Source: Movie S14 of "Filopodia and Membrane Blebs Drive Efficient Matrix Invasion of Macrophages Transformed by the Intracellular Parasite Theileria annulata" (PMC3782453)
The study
The authors use bovine macrophages infected and transformed by the intracellular parasite Theileria annulata (line TaH12810, established from the blood of Holstein calves) as a model of rounded/amoeboid cell movement. They embed the cells in three-dimensional gels and follow their shape, movement and cytoskeletal proteins by live and fixed-cell microscopy.

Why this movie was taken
It is a close-up, at short time intervals, of the shape and surface of a cell embedded in matrigel, a gelled basement-membrane matrix. No drug treatment is stated. The single panel is a grey-scale differential interference contrast (DIC) image; there is no fluorescent marker, so grey levels show optical relief and not the amount of any protein. The gel itself is not labelled. The caption gives a 50 min recording with 15 s intervals, played at 30 frames per second; some file frames are repeats. The printed clock (Acq. Time) runs from 001 to 050 min. Scale bar 10 µm.

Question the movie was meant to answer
How do the shape, the surface and the position of the cell change over time in the matrix, and where on the cell do the changes happen?

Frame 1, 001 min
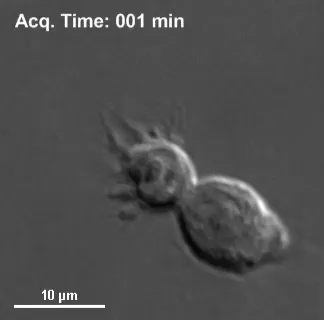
The system is a bovine macrophage transformed by *Theileria annulata*, whose schizont lives free in the host cytoplasm and keeps the host cell proliferating and invasive. In other rounded, amoeboid cells, a contractile actomyosin cortex under the membrane sets shape: myosin II tension raises internal pressure, weak spots in the cortex bulge out as blebs, and actin polymerisation can push out thinner projections. Matrigel surrounds the cell with a mesh that it must squeeze through, push aside or digest. The movie asks where on the surface the cell deforms, and whether that deformation moves the body.

At the start the cell is already polarised. Its body is two smooth, rounded lobes, about 6–7 µm and 11 µm long, joined by a waist roughly 3 µm wide. Pointed and finger-like projections, several micrometres long, cluster on the free side of the smaller lobe, while the larger lobe is mostly smooth and tapers to a faint point at its far end. The smooth, convex outlines suggest a cortex under tension. The waist could be a cell squeezing through a narrow gap in the gel or a ring of cortical contraction; late cytokinesis, or two touching cells, is not excluded. The spiky lobe is probably the front, but one frame cannot show direction. The parasite and nucleus cannot be identified with confidence in DIC.

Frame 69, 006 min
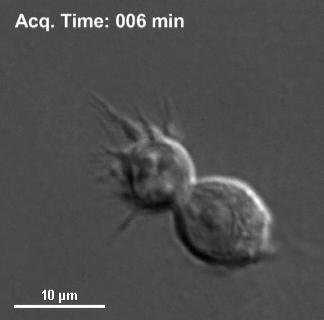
The cell is blebbing almost continuously at its smooth end while its spiky lobe slowly fills. At the far end of the large lobe, rounded bulges up to about 2 µm high rise at a series of neighbouring sites, near 1, 2, 4, 5 and 6 min. Each is gone or reduced to a nub within about 15–30 s, so the outline keeps switching between tapered, flattened and bulging. That shape and speed fit blebs, in which pressure lifts membrane off the cortex and a new actomyosin cortex then probably pulls it back.

On the small lobe, thin projections lengthen, shorten and reorient, like actin-driven filopodia probing the gel; in the study's actin-GFP movie of another two-lobed cell (S10), actin is brightest in the spiky lobe. At 5 min one of them fills into a spindle about 6 µm long with a thread-like tip and drains within about a minute, so a thin projection can also take in cytoplasm.

A round outline with a dark centre shows in the large lobe behind the waist, probably the nucleus, although the small lobe also holds dark-spotted contents. The dark centre has moved about 0.7 µm toward the waist, while the small lobe has widened from about 6.6 to 7.3 µm and its front edge has crept forward by about half a micrometre. The waist, about 3–3.5 µm wide, gives no sign of a closing division furrow.

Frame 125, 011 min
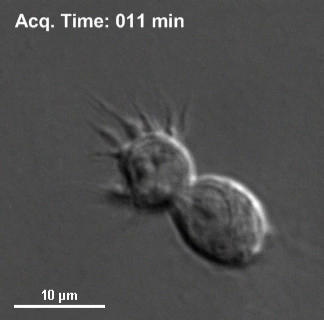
The cell is feeding contents toward its spiky lobe through a waist that stays in place, about 3–3.5 µm wide. The dark centre of the probable nucleus moves nearly 1 µm closer to the waist, the clear arc behind it follows, and the small lobe widens from about 7.3 to 8.2 µm while its front edge gains about half a micrometre. The large lobe loses a little area, and its tip has hardly withdrawn. A nucleus wider than the waist would be expected to slow such a transfer.

The far end keeps blebbing in the first half of this interval: rounded bulges rise at its upper shoulder, lower corner and tip near 7, 8 and 9 min, each for about 15–30 s. The 9 min bulge is lobed, thin-walled and about 2 µm high, with the old cell edge still visible beneath it. This fits membrane lifting off a cortex left in place, though the crumpled outline could also be a collapsing bleb. From 9.5 to 11 min only small points appear and the end is first angular, then rounded, as if cortical tension has been restored.

The small lobe rebuilds its projections: they thin out around 8–9 min, a blunt finger appears at 10 min, and by 11 min a fan of tapered spikes has spread. Such turnover suggests actin-driven probing.

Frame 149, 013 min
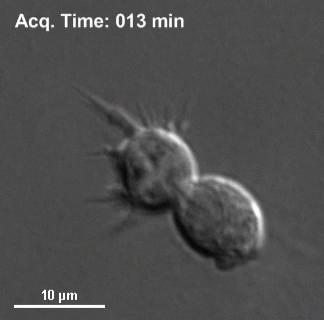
The probable nucleus is being drawn into the waist. Its dark centre, round until now, stretches along the cell axis and tapers toward the small lobe, moving about 1 µm in two minutes, faster than before. By 13 min the surrounding arc has blurred and dark strands run from the large lobe through the waist, which has opened slightly to nearly 4 µm. A focus shift could blur the arc, but the accelerating movement beforehand favours the body itself entering the narrow place. The small lobe reaches about 8.5 µm across and its front edge creeps on by about 0.2 µm.

The large lobe's cortex gives way on its flank. A small bleb rises there, collapses within about 15 s and leaves the edge notched; a larger one, nearly 3 µm wide and about 1.5 µm high, then swells beside it at 12 min with the old edge still visible beneath. It is also gone within 15–30 s. This fits pressure lifting membrane off a weakened cortex, with a rebuilt actomyosin cortex probably retracting it. The far end instead forms small, ragged, shifting protrusions, more like ruffles or crumpled blebs.

On the small lobe, the fan gives way to one dominant projection, broad at its base and about 9 µm long, while a lower one extends and then shortens. Actin growth may be concentrating there.

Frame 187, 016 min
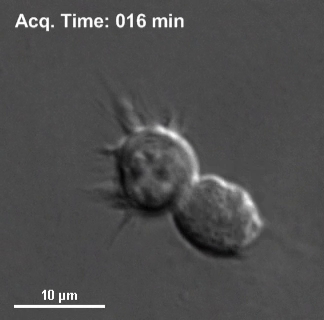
The nucleus has probably finished passing the waist, and the large lobe behind it begins to shrink. A dark band spans the waist until about 14 min; then a dark body appears in the small lobe just beyond the waist, where the cytoplasm had been uniformly grey, and the large lobe is left evenly granular with no arc. The small lobe already held dark-spotted contents at the start, so the nucleus may have straddled the waist from the first frame, and DIC cannot separate it from the schizont. The large lobe loses roughly a tenth of its area and its tip begins to withdraw, while the small lobe reaches about 9 µm across and its front edge gains nearly half a micrometre. Contraction of the rear cortex is the likely drive.

The large lobe also blebs repeatedly along its flank and far end. Small, thin-walled blebs, roughly 2 µm wide, swell at about 14, 15 and 16 min, each collapsing in well under a minute. At 15 min the old cell edge is interrupted beneath one bleb, supporting a local tear in the cortex. By 16 min that edge is notched and crumpled, as expected if a rebuilt actomyosin cortex is retracting the membrane.

The waist is slightly wider at about 4 µm. The long projection shortens by 14 min and another forms nearby by 16 min.

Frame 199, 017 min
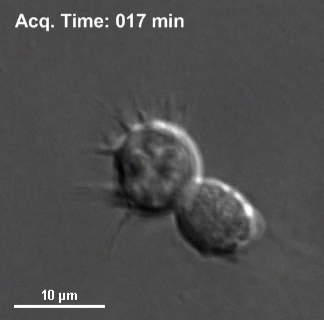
The cell is shifting its contents forward through a waist that stays in place, about 4–4.5 µm wide. The spiky front lobe, called "small" until now, swells from about 9 to 9.3 µm across, while the granular rear lobe becomes shorter and rounder, losing more than a tenth of its area in a little over a minute. These opposite changes support rear contraction pushing cytoplasm into the front, where the dark-spotted, probable nucleus now lies. The rear shrinks faster than before, as expected if the nucleus had been obstructing the waist; in fibrosarcoma cells, movement also speeds up as a squeezed nucleus recoils after a pore (PMC6627020). The front edge gains only about a quarter of a micrometre, so this is redistribution within the cell more than travel.

The rear's crumpled end first smooths as its blebs retract, leaving small ragged remnants beside the tip. A new thin-walled bleb, about 1 µm high and 3–4 µm wide, then rises rapidly at the far end, with the old edge still sharp beneath it. Pressure from the contracting rear probably lifts the membrane there. The front's broad projection meanwhile shrinks to thin spikes, as others lengthen on the adjacent side, consistent with actin-driven probing.

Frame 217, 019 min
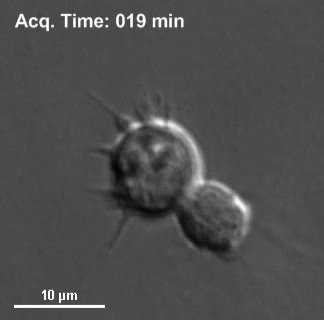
The rear lobe continues to contract toward a waist that stays in place, still about 4.5 µm wide, while the front fills. The front lobe widens slightly to about 10 µm, its leading edge gains another half micrometre or so, and the rear becomes smaller and rounder. This strengthens the case for cytoplasm being squeezed forward, with the dark-spotted, probable nucleus remaining in front, though the body has barely travelled.

The far-end bleb collapses quickly into a crumpled knob, then a small point, and is absorbed in about a minute. A rebuilt actomyosin cortex probably pulls it in, and its contraction may also shorten the rear. Only small ragged protrusions persist at the lower corner. A faint line runs into the gel behind the withdrawn tip; it could be a retraction fibre or strained matrix.

At the front, the broad bundle shortens while a spike on the forward flank lengthens to about 5 µm and another straightens, perhaps under tension from gripping the gel.

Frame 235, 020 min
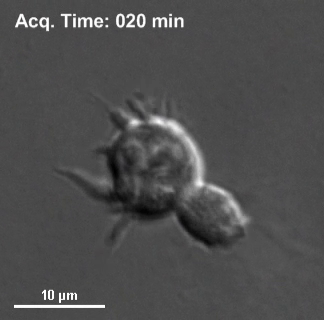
The front lobe is now filling its spikes. Thin projections swell into thick ones and then withdraw one after another, while the rear narrows behind a fixed waist about 4.5 µm wide. The spike nearest mid-front gains a club-like tip, then shrinks to a stub in under a minute. The long forward spike thickens out to its end, and the thickening then moves back to the base, leaving a fine thread. The lower spike follows a similar course, but a neighbour lengthens from about 3.5 to 7 µm and is still thick. Existing actin-rich spikes probably act as guides for cytoplasm and membrane; pressure from the contracting rear may help fill them, though local actin growth could do it alone.

The rear lobe narrows from about 7 to 6 µm and becomes angular, with only small, short-lived bumps at its tip. The line in the gel still lies behind that tip, making a retraction fibre somewhat more likely than strained matrix. The front body gains at most half a micrometre, so the cell still has no clear traction.

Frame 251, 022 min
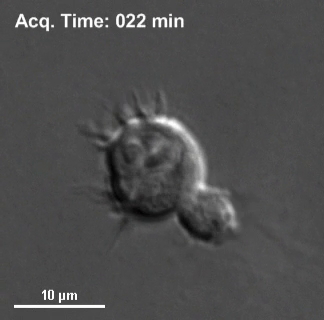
The rear lobe is still emptying into the front, and its surface is now crumpling as it shrinks. It shortens gradually from about 7.5 to 6.5 µm behind an essentially unchanged waist, while its smooth edge breaks into small knobs and folds that rearrange within tens of seconds. Membrane and cortex probably buckle because volume leaves faster than the excess surface can be taken up; many small blebs could look similar. Fine streaks run through the waist early on. Later, a smoother crescent of cytoplasm lies in the front lobe between the probable nucleus and the waist-side flank, consistent with forward flow, though focus may contribute.

At the front, the 7 µm spike thins and withdraws within about a minute, and the lower one shrinks to a thread, so filling again does not lead to advance. New 2–3 µm spikes rise on the forward flank, probably by actin growth. The front edge barely gains ground, so the rear's withdrawal mainly makes the cell more compact.

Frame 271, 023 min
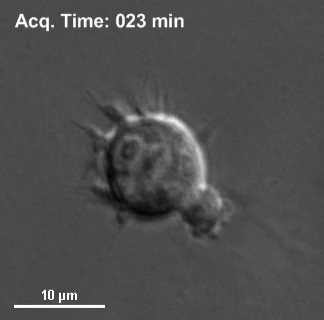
The rear lobe is collapsing faster, and more of its contents have probably passed into the front. It holds its length for the first part of the interval, then shrinks quickly from about 6.5 to 4.5–5 µm, and is now little wider than the unchanged 4 µm waist. Granules appear in the smooth crescent beside the probable nucleus, supporting forward flow, though focus may contribute. The front stays about 11 µm across, so its gain could be in depth or too small to measure.

The rear's surface remains knobbly, as expected if membrane is left in excess. Thin-walled blebs also swell there, one early and short-lived, another about 1.5 µm across at the end, so pressure persists as the lobe empties. The line in the gel stays put as the cell withdraws, fitting a retraction fibre or matrix track.

At the front, one spike swells and thins again, while two others extend to 4–5 µm with thick bases and thread-like tips. Faint projections now appear on the waist-facing flank too, so probing is spreading around the lobe without moving its leading edge.

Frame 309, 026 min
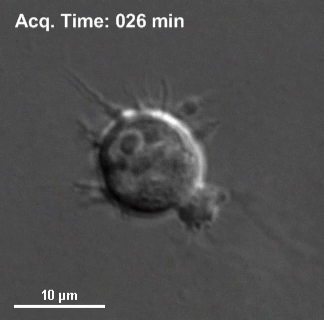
The cell has nearly finished emptying its rear, and its front lobe is now visibly expanding forward. The leading edge advances gradually by about 0.6 µm, stretching the lobe from about 11 to 11.7 µm between its front and the waist. Rear shrinkage slows to roughly 4 µm long, with the waist still nearly 4 µm wide. Contraction has probably moved most of the available volume, so much of the gain reflects filling. The lower flank of the lobe, beside the waist, also begins to draw forward by about 0.2–0.5 µm after being pushed back while the lobe filled, the first hint that the body itself is shifting. A ringed, dark-centred body, possibly a nucleolus or vacuole, does not follow the edge forward, fitting added cytoplasm ahead of it.

The rear switches within tens of seconds between smooth, thin-walled caps and knobbly folds, as expected if blebs still inflate and collapse there.

Front spikes form clubs and beads about 1.5–2.5 µm wide in turn around the lobe, each lasting under a minute. Some seem joined to the body only by a thread, suggesting packets of cytoplasm confined along a projection, though links may lie out of focus. The longest spike reaches 8 µm, then thins.

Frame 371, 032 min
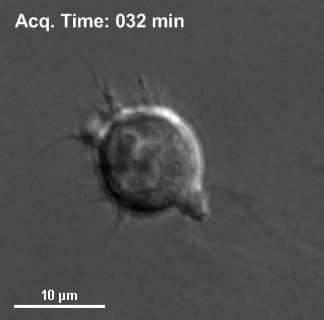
The front is now concentrating its pressure-filled protrusions on the pole directly opposite the shrinking rear. At 27 min an oval, thin-walled bulge about 4 µm long swells on the forward flank where a clubbed spike stood, and is nearly gone by 28 min. Bulges then grow around the base of the long spike, merging by 29 min into a granular, spindle-shaped protrusion about 7 µm long with a thread-like tip. It narrows at 30 min, collapses by 31 min, and a bulge about 2 µm wide with a curved thread follows. Bleb-like filling along existing actin spikes, then cortical retraction, probably explains this, as the flank spikes become sparse.

The rear shrinks gradually from about 4 to 3 µm into a tapered stub, and the waist narrows slightly. The front lobe no longer grows, yet its leading edge still gains about 0.3 µm and its trailing flank follows by a similar amount, so the body may be starting a slow creep; what pulls or pushes it is not visible. The line in the gel no longer meets the rear tip, which now favours a matrix track over a retraction fibre, unless the link is out of focus. From about 30 min thin dark processes also reach into the field some distance behind the tail, probably from a second cell.

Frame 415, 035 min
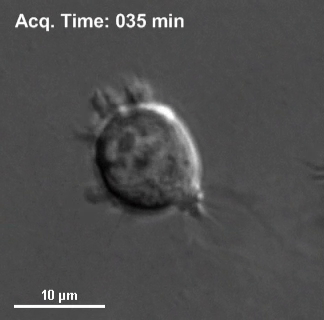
The cell is now close to a single egg-shaped body, with the rear reduced to a small knobbly tail. The rear stub shrinks from about 3 to 2–2.5 µm, and the shoulder beside the waist straightens. This fits continued cortical contraction drawing the remaining rear into the front.

The rear also re-extends thin spikes of about 3 µm: one late in minute 32, lost by 33 min, then a pair at 34 min that shortens to threads and a knob. Retraction fibres left by a withdrawing tip would not normally regrow like this, so renewed actin growth or pressure-filling is more likely.

At the front, the long curved thread withdraws and bulging returns to the forward flank. A rounded bulge about 2 µm wide enlarges by 33 min, collapses to spikes by 34 min, and refills into two clumps by 35 min. Recurrence there suggests a persistently weak cortex or reused spikes as guides. The leading edge gains at most 0.4 µm, while the nuclear-region dark body stays put, so traction remains unproven.

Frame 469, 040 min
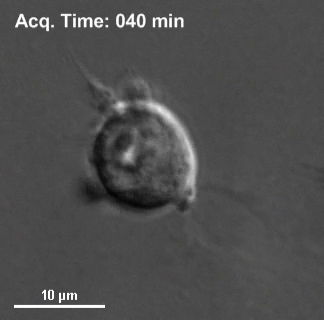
The cell has nearly absorbed its rear and keeps recycling one long projection at the pole opposite it. The clumps there first swell into a spindle with a thread-like tip by 37 min. The spindle then drains to a slender, straight spike by 38 min, while most of its length remains. The base fills again by 40 min, leaving a projection 7–8 µm long. A retained actin core would explain this, with cytoplasm repeatedly filling and leaving its sleeve of membrane. A neighbouring bulge shrinks to fine spikes and reswells to about 2.5 µm, and a dark, out-of-focus bulge enlarges on another flank.

At the rear, spikes regrow at 37–38 min and then withdraw, leaving a knob about 1.5 µm across, so the tail still protrudes as it contracts.

The trailing flank and the leading edge each creep forward by about 0.3–0.4 µm, and the ringed dark body shifts forward with them. Front, contents and rear moving together suggest a small displacement of the whole body, at well under a tenth of a micrometre per minute, although DIC does not show whether traction or rear squeezing drives it. The bright spot growing beside the dark body may reflect rearrangement or focus.

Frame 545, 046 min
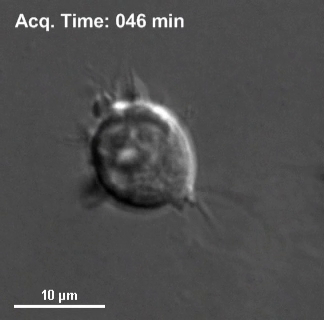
The cell has settled into a compact body that nearly holds its position while both poles keep probing. It stays about 11 µm across, and its edges shift by only about 0.1–0.2 µm in six minutes, so the slight creep seen earlier has slowed further rather than become faster travel.

At the front, the long projection is gone by 41 min. Its cytoplasm-filled base is replaced by curved threads up to about 5 µm long, then by a fan of shorter, straighter spikes by 45 min, with a beaded tip and a tapered cone at 46 min. A new flank spike reaches 3–4 µm at 44 min, then thins. Actin-driven turnover probably dominates, with less filling.

The tail re-extends at 41–42 min, withdraws to a point by 44 min, then sends out a 3–4 µm spike by 46 min. Faint gel lines again converge on it, so strained or attached matrix regains plausibility, though focus could contribute.

A rounded outline enclosing several dark bodies becomes clearer, supporting a nucleus with nucleoli.

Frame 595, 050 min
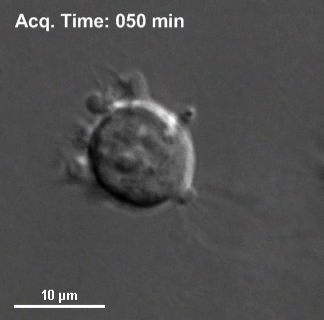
The cell switches its front from thin actin-like probing back to pressure-filled protrusion, while its body hardly moves. Until 48 min the spikes stay slender, and the tapered cone lengthens to about 6 µm. By 49 min the cone has filled into a club with a thread-like tip about 8 µm from the body, and by 50 min it has shrunk to a lobed bulge of about 3.5 µm. Rounded bulges of about 1.5–2 µm then appear on both flanks, one seemingly held on a thin stalk. Such near-simultaneous filling suggests a rise in internal pressure, probably from cortical contraction, though local weakening at several spikes could do the same.

The tail spike withdraws by 47 min and the tail ends as a knob, with gel lines still converging on it. The nuclear outline and bright spot fade after 49 min, through internal rearrangement or focus.

The body edge shifts by at most half a micrometre here. Over 50 min the cell has gone from two lobes to one: its rear tip has come forward about 11 µm and its front edge about 5 µm, mostly by steady filling of the front from the rear and least during these last minutes, when protrusion is busiest.

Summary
The system is a *Theileria*-transformed macrophage moving its contents, probably including its nucleus, through a narrow place in matrigel. At 1 min the cell has two lobes joined at a waist: a spiky front about 7 µm across and a larger, smoother rear about 11 µm long. Until about 13 min the front turns over thin, probably actin-driven projections, and the rear swells blebs that last about 15–30 s. Meanwhile a round, dark-centred body in the rear, probably the nucleus, drifts about 2.5 µm to the waist; a dark band crosses the waist at 13–14 min and a dark body then lies beyond it. Only after this does the rear shrink fast. Its projected area falls from about 78 to 19 µm² between 16 and 27 min, while the front's rises from about 94 to 144, so cytoplasm has probably been squeezed forward by rear contraction. By 35 min the rear is a small tail, and protrusions continue around one rounded body.

Over the whole movie the rear tip moves up about 11 µm and the front edge advances about 5 µm, so the cell is relocated. The nuclear passage remains probable and not certain: the front already holds dark-spotted contents at 1 min, so the nucleus may have straddled the waist, and no marker separates it from the schizont.

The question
The movie answers the question clearly for shape and surface, and partly for movement. The cell goes from two lobes (1 and 16 min) through an emptying rear (22 min) to one body with a tail (32 and 50 min). Surface changes sit mainly at the poles: spikes at the front throughout, some filling with cytoplasm from 5 min; blebs and folds on the rear until it empties; and rounded, filled protrusions at the front and flanks later. The projected centre shifts forward by roughly 9 µm, mostly by passing contents through the waist. The front edge creeps at about 0.1 µm per minute at first, 0.2 while the rear empties, and 0.05 or less at the end. From 32 to 50 min front and trailing flank both move forward about 1 µm, more than the drift of under 0.2 µm seen in the background pattern. DIC cannot show the forces or the matrix directly.

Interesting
1. The rear empties fastest after the probable nucleus has passed the waist, which itself stays within about 1 µm of its place. The nucleus may be the slow step, as in fibrosarcoma cells that accelerate when a squeezed nucleus recoils (PMC6627020); confidence is moderate. The waist may be a gel pore or an anchored contractile ring, and regression of incomplete division is not excluded. Labelled matrix with DNA, parasite and myosin markers, plus laser cutting of the waist cortex, would separate these.

2. Front spikes repeatedly fill into clubs or bulges and drain back (first at 5 min, often from 20 to 50 min). Actin spikes may guide pressure-driven filling. The behaviour is clear, the mechanism a guess; another two-lobed cell of the study does carry its brightest actin-GFP in the spiky lobe (S10). Imaging actin, membrane and a cytosolic dye together, with and without myosin or Arp2/3 inhibition, would test it.

3. Faint lines lie in the gel behind the rear and converge on the tail at 50 min. Another cell of this line (S6) leaves lasting faint outlines in the gel where it has been, so a track is the best guess; strained matrix or retraction fibres remain possible. From about 30 min processes, probably of a second cell, enter the field behind. Bead tracking, matrix and membrane labels, and cutting the tail would distinguish these.

